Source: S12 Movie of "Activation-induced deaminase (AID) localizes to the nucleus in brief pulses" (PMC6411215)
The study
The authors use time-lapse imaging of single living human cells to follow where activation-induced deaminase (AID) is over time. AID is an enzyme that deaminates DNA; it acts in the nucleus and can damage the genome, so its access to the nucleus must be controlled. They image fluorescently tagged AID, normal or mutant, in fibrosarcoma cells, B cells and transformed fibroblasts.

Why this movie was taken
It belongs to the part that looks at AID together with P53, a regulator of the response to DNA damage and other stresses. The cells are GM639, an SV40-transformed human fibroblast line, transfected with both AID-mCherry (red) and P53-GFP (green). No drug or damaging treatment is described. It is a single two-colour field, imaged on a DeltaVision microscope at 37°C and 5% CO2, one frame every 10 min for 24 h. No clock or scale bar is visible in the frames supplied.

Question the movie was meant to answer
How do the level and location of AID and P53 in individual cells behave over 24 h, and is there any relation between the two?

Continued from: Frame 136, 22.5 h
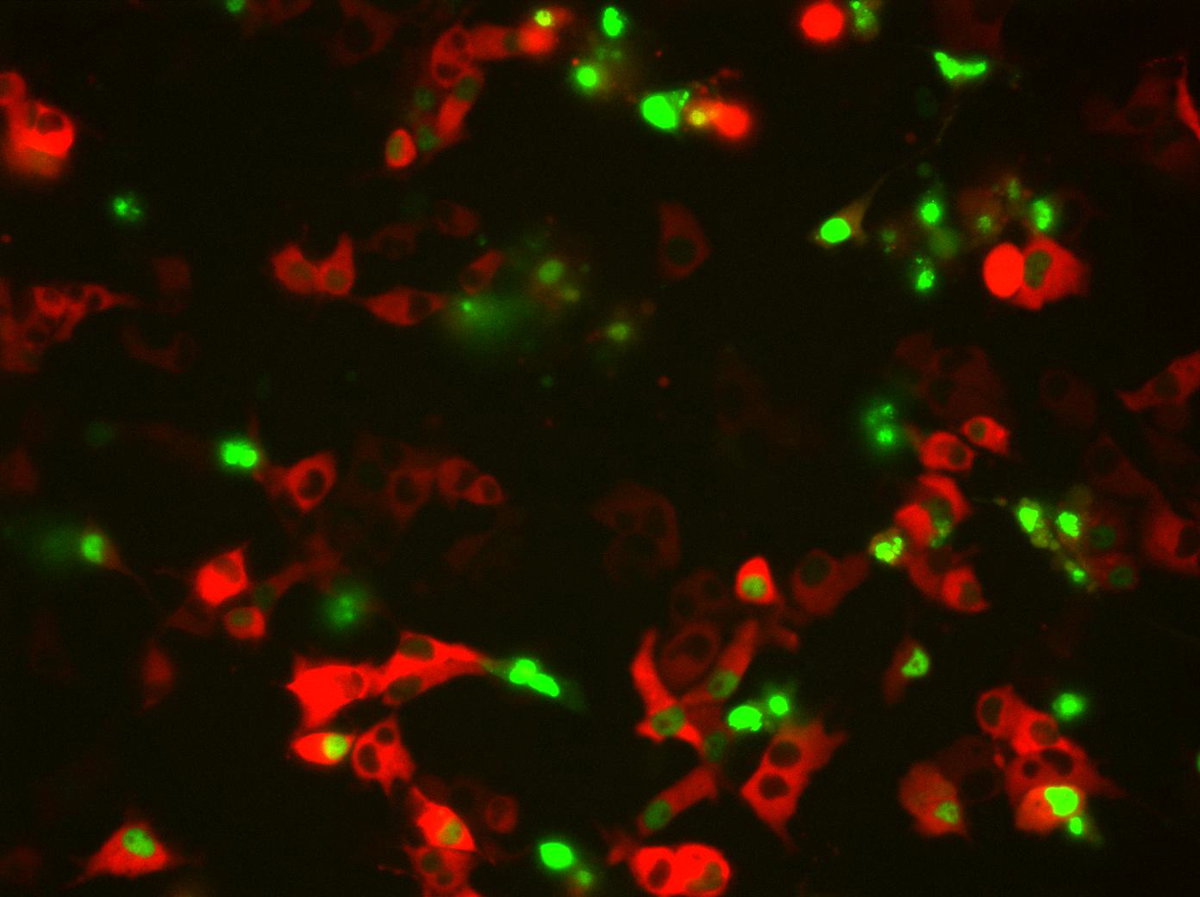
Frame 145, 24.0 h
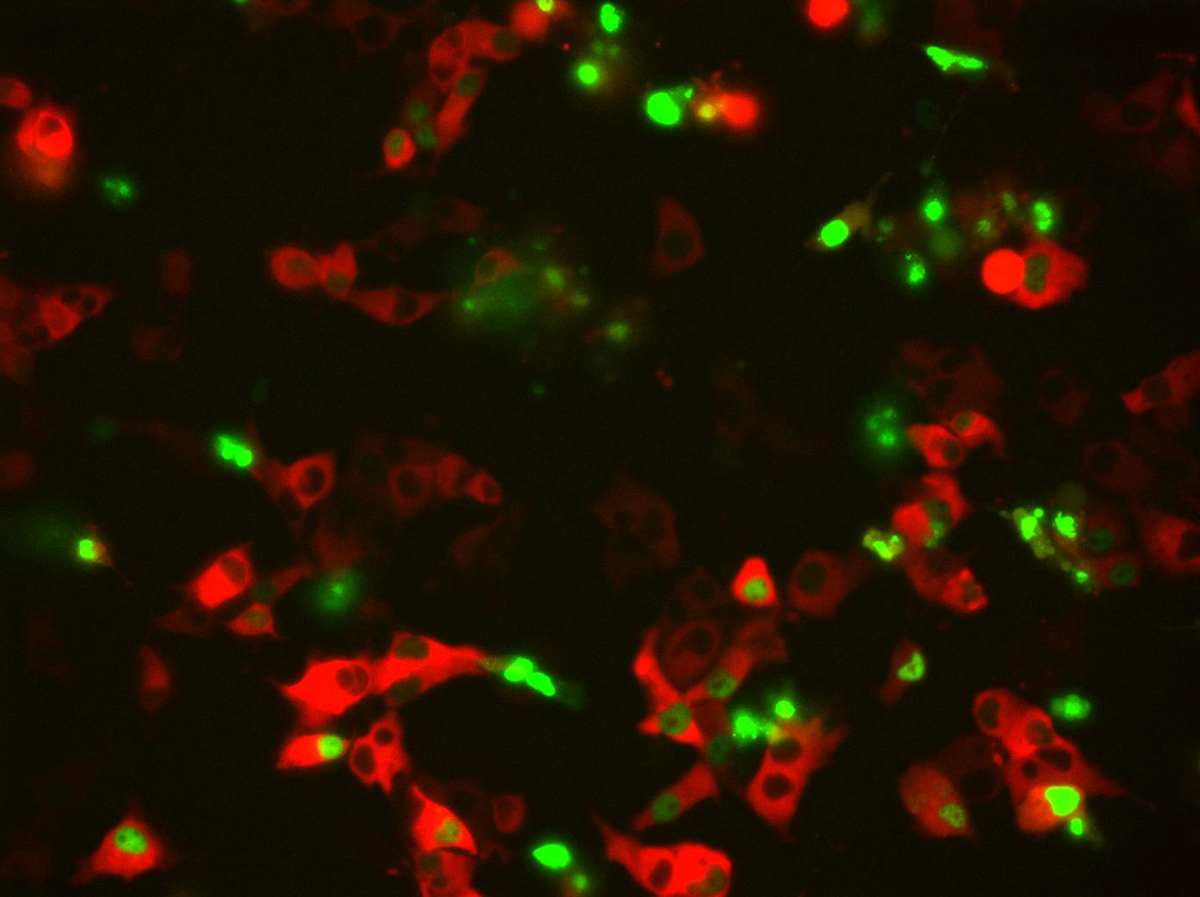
Most cells end the movie with AID-mCherry in the cytoplasm, whether or not their nuclei contain P53-GFP. The lower-right cell still has AID across its faintly P53-positive nuclei, over two hours into its second episode, without dying or clearly gaining P53.

P53-rich cells are still dying. In the lower centre, a P53-bright cell with little visible AID keeps a smooth body until about 23.3 h, then becomes irregular and lobed by 23.7 h, consistent with apoptosis. At the left edge, a cell whose nuclear P53 has climbed steadily since about 10 h withdraws its process and condenses with merged signals at 24.0 h. The compact double-positive cell in the right cluster separates further into lobes. The isolated AID cell at lower left has also accumulated P53 for the whole 24 h, yet stays spread, so high P53 does not kill at once.

The smooth AID oval in the right-hand pair is undivided after about three hours; a mitotic delay is possible but unproven.

Across 24 h, nuclear P53 is neither sufficient to draw AID in nor visibly represses it. The two mix in mitosis, in collapse, and in brief reversible episodes in a few interphase cells. P53 often rises before death, but overexpression and large T antigen complicate causation, and low nuclear AID could escape detection.

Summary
AID-mCherry is kept mostly cytoplasmic, in other work by CRM1-dependent export, retention and nuclear degradation [PMC2907397, PMC4565580], while P53-GFP concentrates in nuclei, probably stabilised here by large T antigen and overexpression. Most AID-expressing interphase cells kept this separation from 0.0 to 24.0 h while crawling and reshaping.

Three things interrupted it. In mitosis, cells rounded, lost the nuclear boundary and divided (4.0, 5.3, 6.3–8.0, 11.3, 13.3, 20.3 and 21.3 h), and most daughters soon showed AID around dark nuclei again. In death, P53-rich cells collapsed repeatedly, especially from 7.2 h, and the signals merged as they shrank; several remnants then lost AID but kept P53, as expected if soluble AID leaks while P53 stays with condensed chromatin.

The third was brief AID overlap with the nucleus in cells that neither divided nor died: in three spread cells (1.0–1.5 h, 3.0–3.3 h in a spindle-shaped cell, and 18.3–19.2 h with a second episode from 21.5 h), intermittently in one rounded cell (to 3.5 h), and with full P53 mixing in a fifth (3.0–3.5 h). Nuclear AID rose within 10 to 20 minutes to about the cytoplasmic level and usually fell again within about an hour or less.

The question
The movie answers this partly. AID is steadily cytoplasmic in most interphase cells but can enter nuclei in short, unsynchronised episodes. P53 behaves differently: it tends to accumulate over many hours. Of 52 P53-positive nuclei within AID-containing cytoplasm that could be followed for over 10 h, 21 rose more than 1.5-fold and 4 fell by a third or more. The isolated AID cell at lower left climbed from barely detectable to bright, and a pair without AID switched P53 on near 3.8 h and began dying near 19.5 h.

No fixed relation is visible. AID surrounds P53-positive nuclei at all times, so nuclear P53 is not sufficient for lasting nuclear AID or for AID loss. AID entered nuclei with no, little or substantial P53. P53 rose after the 3.0 h episodes in two cells, but also rose in cells with no episode, and did not rise promptly after 18.3 h. A weak or delayed coupling remains possible and would need many single-cell nuclear traces aligned to AID entry.

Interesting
1. The transient episodes may have two causes. At 3.0 h, beside the AID-containing fragments, P53 escaped as AID entered and took over an hour to return, as in reversible envelope rupture. In the spindle-shaped cell P53 stayed nuclear, which favours altered import, export or degradation. I am confident of the timing, less of the causes, because cell thickening or focus can mimic entry. Confocal imaging every minute with an import reporter and a DNA label would separate them: rupture should release the reporter.

2. Several AID-rich cells stayed round for about two and a half to three and a half hours before dividing (7.7–11.0, 10.7–13.3, 17.0–20.3 and 17.7–21.3 h), and one left-edge division (14.2–17.0 h) left about four small nuclei. AID-induced damage, large T antigen or phototoxicity could be responsible. Labelled histone with catalytically dead AID, mCherry-only and low-light controls would test it.

3. Dying cells lost AID before P53 (1.5–2.3, 11.3–12.8, 17.0–17.3 h), so P53-only remnants may once have held AID; the pair that switched on P53 alone shows that not all did. I am fairly confident of the order, less so of leakage. A membrane-impermeant dye with a soluble mCherry control would test leakage; a caspase reporter would test apoptosis.

